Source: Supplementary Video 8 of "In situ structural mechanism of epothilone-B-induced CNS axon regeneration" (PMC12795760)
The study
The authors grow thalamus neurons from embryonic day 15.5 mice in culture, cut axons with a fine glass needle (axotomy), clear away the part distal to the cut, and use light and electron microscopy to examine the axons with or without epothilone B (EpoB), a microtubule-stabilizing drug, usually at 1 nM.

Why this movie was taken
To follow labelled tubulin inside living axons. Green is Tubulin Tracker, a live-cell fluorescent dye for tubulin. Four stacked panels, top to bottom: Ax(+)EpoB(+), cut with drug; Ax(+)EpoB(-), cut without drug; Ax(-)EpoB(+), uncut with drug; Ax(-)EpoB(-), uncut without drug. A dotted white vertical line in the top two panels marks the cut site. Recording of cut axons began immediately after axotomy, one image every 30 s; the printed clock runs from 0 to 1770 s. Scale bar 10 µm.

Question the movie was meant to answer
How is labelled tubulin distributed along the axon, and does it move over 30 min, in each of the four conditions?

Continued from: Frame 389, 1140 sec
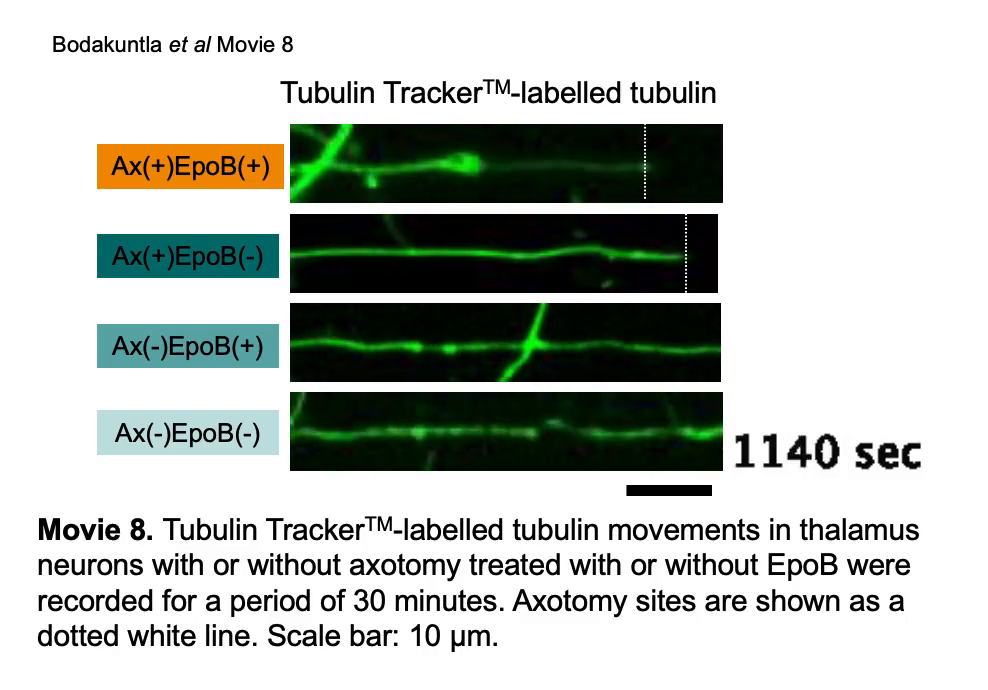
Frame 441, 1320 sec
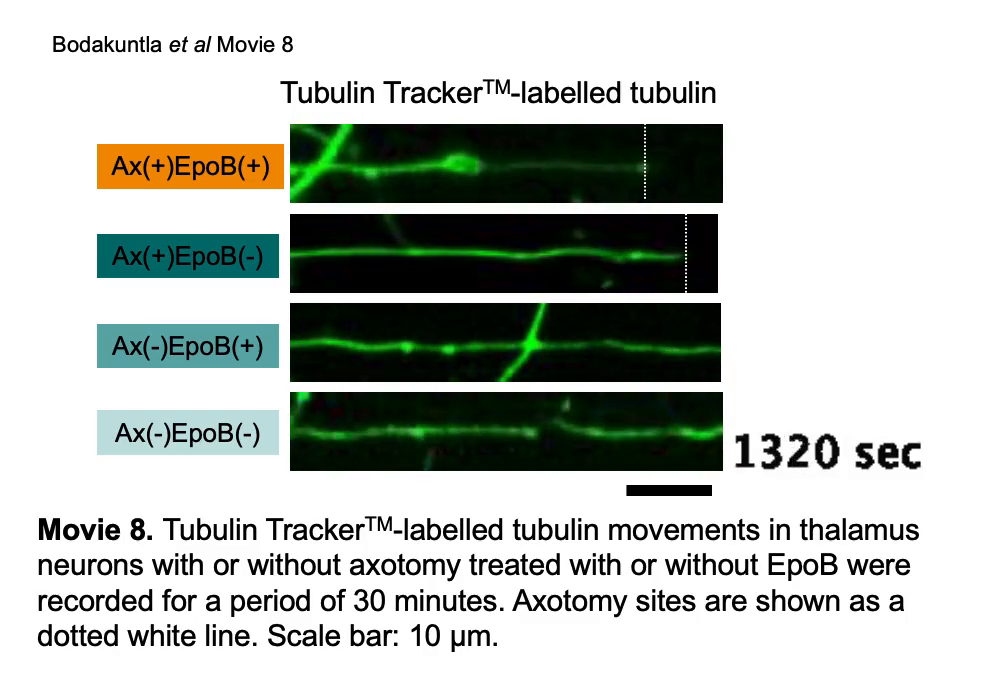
The uncut untreated axon now probably shows a side process at its kink. The arch lengthens through 1200 s, then by 1230 s label rises sideways from it, and by 1320 s a bright spot sits about 3 µm off the shaft. A faint spot stood in nearly the same place at 90–150 s, so tubulin is more likely entering, or coming into focus in, an existing filopodium or early branch than building a wholly new one; a loose bundle splaying out would look similar. I earlier treated the kink as a flexing bundle or shuttling packets; it may instead be the base of this process.

The cut axon without drug now loses label near its end. Its last 3 µm are about 40% weaker than at the start by 1260 s, a swelling stands out about 6 µm from the cut, and a weak patch lies beside the neck behind it, so microtubules are probably being lost or splayed there. The tip has not yet pulled back.

The uncut axon with EpoB still moves cargo: one spot holds near 10 µm from the crossing neurite while its partner draws close, then lies about 15 µm away by 1320 s. In the cut axon with EpoB, the weak spot stays at the wound, supporting arrest there. The side process comes and goes, and the bulb becomes ring-like again without advancing.

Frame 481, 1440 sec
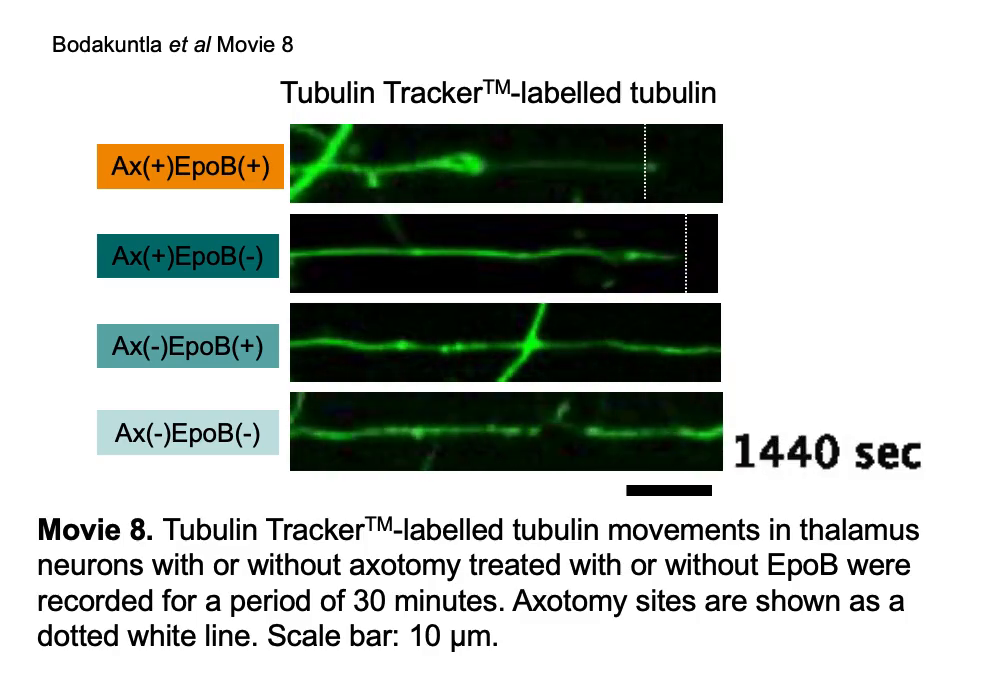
The cut axon with EpoB may be extending its severed end slightly. The weak spot that stopped at the wound lies at the cut through 1350 s, then up to 1 µm beyond it from 1380 to 1440 s, with the strand still attached. The tip probably protruded a little, or the strand relaxed and carried it forward; such a small step is not yet sustained regrowth. The bulb's front creeps less than half as far. The side process reappears at 1410 s, so it either re-extends or returns to focus.

The cut axon without drug is dying back at its tip. Its last 3 µm keep only about a third of their early label by 1440 s, and its tip has retreated by about 1 µm since 1350 s, while the swelling 6 µm from the cut stays bright. Local microtubule loss fits this better than bleaching, because the shaft farther back keeps about 70%.

The uncut untreated axon keeps its side process: label weakens by 1410 s, then a bright, elongated process stands off the shaft at 1440 s. Label on the shaft just beyond its base recedes by 3–4 µm, but transfer into the process is unproven. In the uncut axon with EpoB, one spot runs out to about 18 µm from the crossing neurite by 1350 s and returns inward, while the spot near 10 µm becomes a pair.

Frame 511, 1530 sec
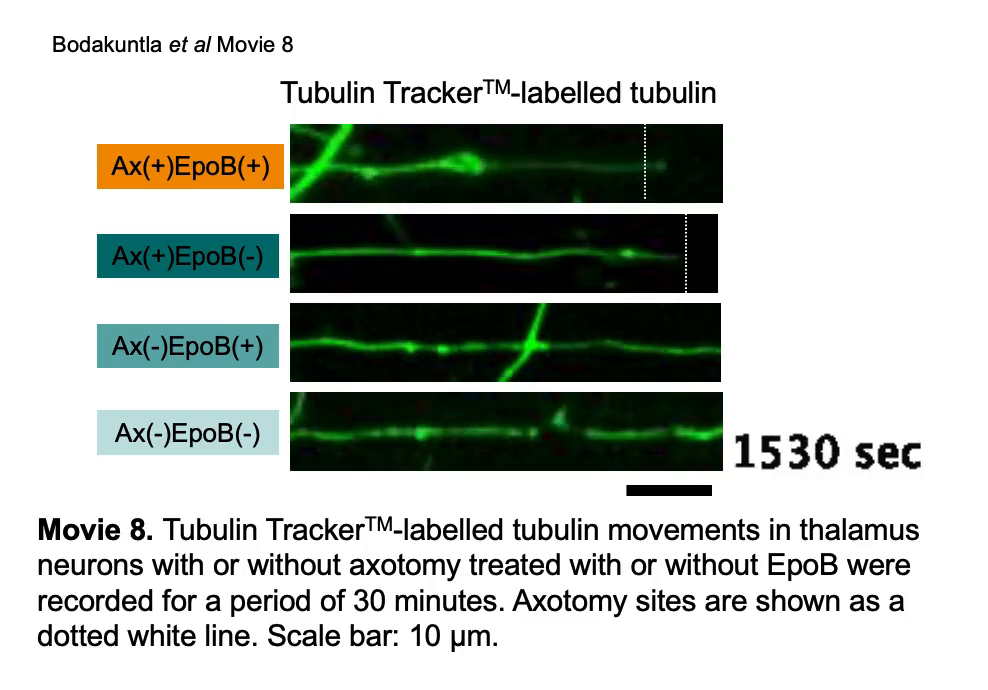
The cut axon with EpoB is probably extending its severed end slowly. The weak spot at its tip moves from about 1 µm beyond the cut at 1440 s to nearly 2 µm by 1500 s, then pauses. Two steps in the same direction make real protrusion more likely than I allowed earlier, although a relaxing strand could still carry the spot. The strand stays weakly labelled and the bulb fills and becomes lumpier, its front creeping by only a fraction of a micrometre, so any early outgrowth is not a forward movement of the main microtubule mass. The side process folds back to the shaft again.

The cut axon without drug keeps losing its end: the last 3 µm fall to about a fifth of their early label, leaving a thin, dim tip, while the swelling brightens and backs off to about 7 µm from the cut. Tubulin may be collecting in the swelling as polymer beyond it is lost.

The uncut untreated axon keeps reshaping its side process: label stretches about 4 µm off the shaft at 1470 s, then condenses into a broad, tapered base by 1530 s. The shaft beside it keeps a 5–7 µm weak gap, probably poor in polymer or out of focus. The uncut axon with EpoB regroups its paired spots into one.

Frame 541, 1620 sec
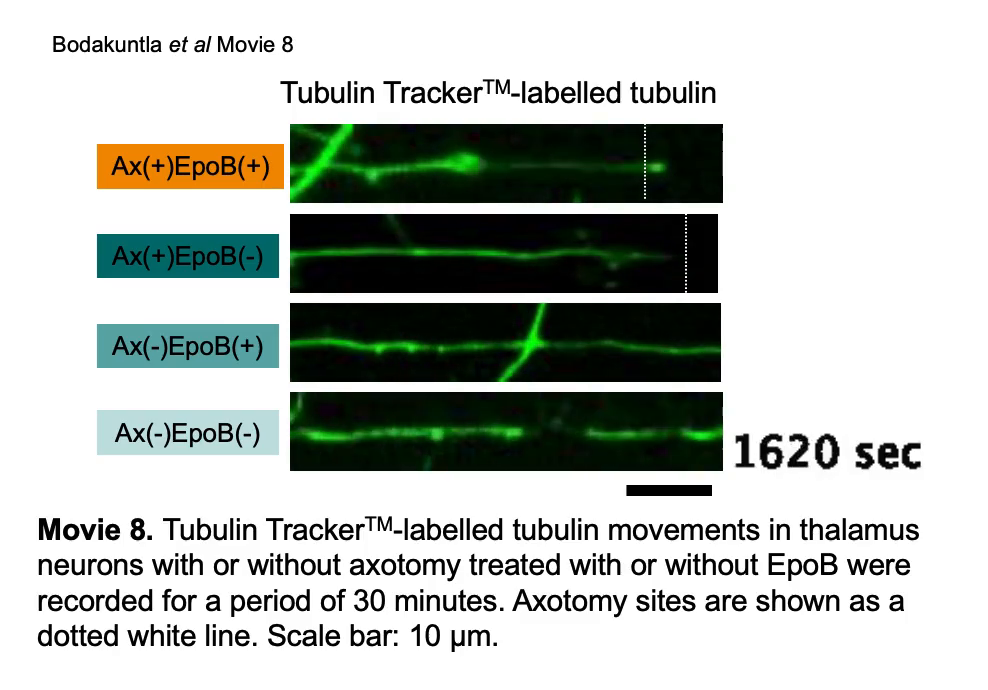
The cut axon with EpoB probably delivers a second packet to its severed end. A bright spot sits about 9 µm past the bulb at 1560 s; by 1590 s it is gone and the tip, weak until then, brightens sharply and stays bright. If this is one object, it covered about 12 µm at roughly 0.4 µm/s, suiting kinesin-driven cargo. The tip stays 1.5–2 µm past the cut, so material arrives without further extension, and the bulb holds.

The cut untreated axon's breakdown reaches its swelling, which loses nearly half its brightness by 1560 s; its last 9 µm then become a weak, splayed patch with a side spot, and the remaining tip retreats to about 3 µm from the cut. Its microtubules are probably fraying or breaking down, though focus could contribute.

The uncut untreated axon loses most label from its side process while the adjacent shaft end brightens, so the label may have withdrawn there, leaving a gap of nearly 8 µm. Its largest varicosity-like spot, still since 270 s, steps back about 2 µm by 1620 s, close to its starting place, so it is probably cargo that parks at preferred sites. In the uncut axon with EpoB, one spot moves out to about 18 µm from the crossing neurite.

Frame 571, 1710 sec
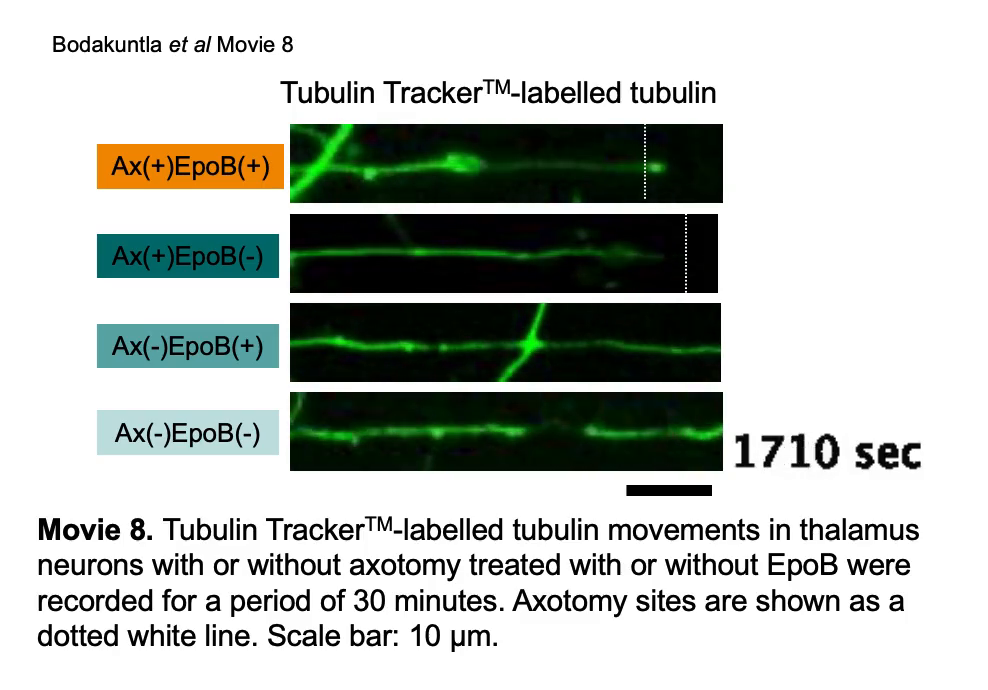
The cut axon without drug continues to break down at its end. Its side spot merges into the splayed patch by 1650 s, and by 1680–1710 s this becomes a weak, rounded swelling about 8 µm from the cut. The thin tip beyond dims and shortens further, which suits local microtubule loss, although defocus could shorten a weak tip too. The long shaft behind stays continuous but is not spared: by 1710 s it has lost about 40% of its early label, against about 60% around the swelling and over 90% in the last 3 µm. Bleaching may explain part of the even loss, but not this gradient toward the wound.

The cut axon with EpoB keeps its delivered label at the tip, still 1.5–2 µm past the cut, and its bulb turns lobed without moving. Material is retained there, with no further extension.

In the uncut untreated axon, small spots lie in the gap and one reaches the far shaft end by 1680 s; the gap is then nearly empty at 1710 s. The gap is therefore probably a thin, polymer-poor but continuous stretch that cargo can cross. The uncut axon with EpoB retains spots near 10 and 14 µm from the crossing neurite; its 18 µm spot moves inward and probably merges, and another appears about 22 µm away.

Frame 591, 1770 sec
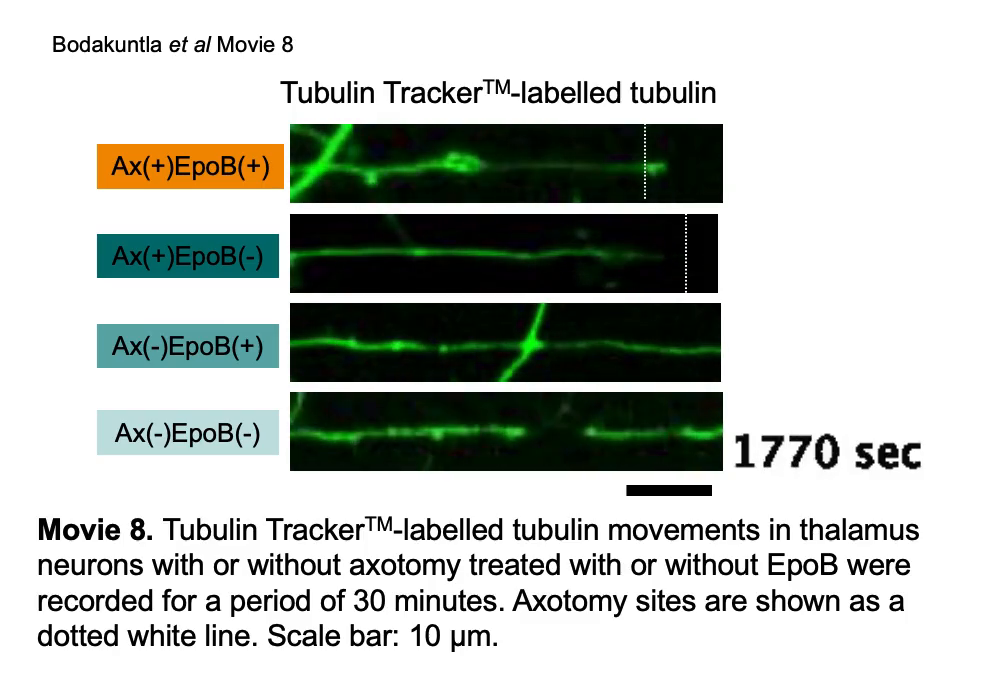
The cut axon with EpoB is probably building up labelled material at its severed end. The tip divides into two spots by 1740 s, one at the cut and one about 2 µm beyond, then becomes a continuous wedge by 1770 s as the last part of the strand brightens. Its leading edge does not advance, so this is local accumulation, perhaps polymer or stalled cargo, and not growth. The bulb stays in place, and the side spot lifts off and returns.

The cut untreated axon briefly gains a bright spot in its swelling, then loses it as the swelling weakens. Its faint outermost tip holds, but the label behind it keeps fading, so the loss that began near the wound is still progressing.

The uncut untreated axon shows a faint forked process about 3 µm off its gap, suggesting that the earlier process lost label or focus without disappearing. The uncut axon with EpoB shifts one spot outward by about 1 µm and a farther one inward by about 1.5 µm.

Over 30 minutes, small packets move in both EpoB axons and more rarely in the untreated uncut one, without bulk flow. The cut untreated axon loses label toward its wound, whereas the cut EpoB axon gains label at its tip. One axon per condition cannot establish a drug effect.

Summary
Axonal microtubule bundles support the axon and carry motor-driven cargo, while exchanging tubulin with a soluble pool. In the cut axon with EpoB, labelled tubulin ends mainly in a bulb about 20 µm short of the wound, with a weak strand continuing to the cut. The bulb changes shape repeatedly with its front moving by little more than 1 µm. Spots appear along the strand at 1020–1080 s and 1560–1590 s, probably cargo reaching the severed end. That end lies about 2 µm past the cut by 1500 s and gathers label by 1770 s. The cut axon without drug stays labelled to its tip for about 20 minutes but bows near its end by 930–1260 s. Its last 3 µm then lose two-thirds of their label by 1440 s and over 90% by 1710 s, its end splays from 1560 s, and its visible tip recedes by at least 2 µm. In the uncut axon with EpoB, spots shift, pause and probably reverse on a continuous bundle. The uncut untreated axon reshapes a kink and side process (1230–1530 s), leaving a weakly labelled gap of about 7 µm.

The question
The movie answers partly. Distribution is clear: with the cut and EpoB, tubulin label is concentrated in a bulb well behind a weak strand (0–1770 s); with the cut alone, it runs nearly to the wound and is then lost from the end backward (compare 0, 930 and 1770 s). The uncut axon with EpoB starts nearly uniform, gains spots, and loses about half its label beyond the crossing neurite; the uncut untreated axon is patchy. Packet movement is clearest at 630–750 s in the uncut EpoB axon (about 8 µm in two minutes) and at 1020–1080 s in the cut EpoB axon. The uncut untreated axon moves its largest spot about 2 µm at 270 s and back at 1620 s. No bulk tubulin flow is evident. One axon per condition, 30 s sampling, bleaching, focus shifts and probable dye competition with EpoB prevent a firm drug comparison.

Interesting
1. The cut EpoB bulb repeatedly becomes ring-like (360, 930, 1770 s) without moving. It could hold looped microtubules that cannot extend into the strand. I am moderately sure of the ring, less of its cause. Correlative electron microscopy of the same axon, with EB3 comets, would show polymer paths and growing ends.

2. The weak strand seems to carry cargo to the wound despite little label, at about 0.26–0.4 µm/s, faster than plus-end growth in hippocampal axons (0.11 µm/s, PMC4893161). A few microtubules may suffice for delivery to the tip. The cargo may itself be tubulin: companion recordings show kinesin-1 (KIF5) on tubulin spots and a cluster of tubulin oligomers in an EpoB-treated regenerating axon. I am moderately confident. Imaging tubulin, KIF5 and tagged organelles several times a second, with kinesin-1 inhibition, would identify the spots, and electron microscopy would count the tracks.

3. The cut untreated shaft becomes wavier near its end by 930 s, most at 1080–1260 s, before the end thins and splays. Its tip meanwhile edges about half a micrometre toward the cut, so lost tension or pushing from behind fits better than retraction; the bundle may buckle where microtubules later break down. I have low to moderate confidence; drift or focus could contribute. Tracking fixed bleached marks with a membrane label, with and without myosin or kinesin inhibition, would test this.

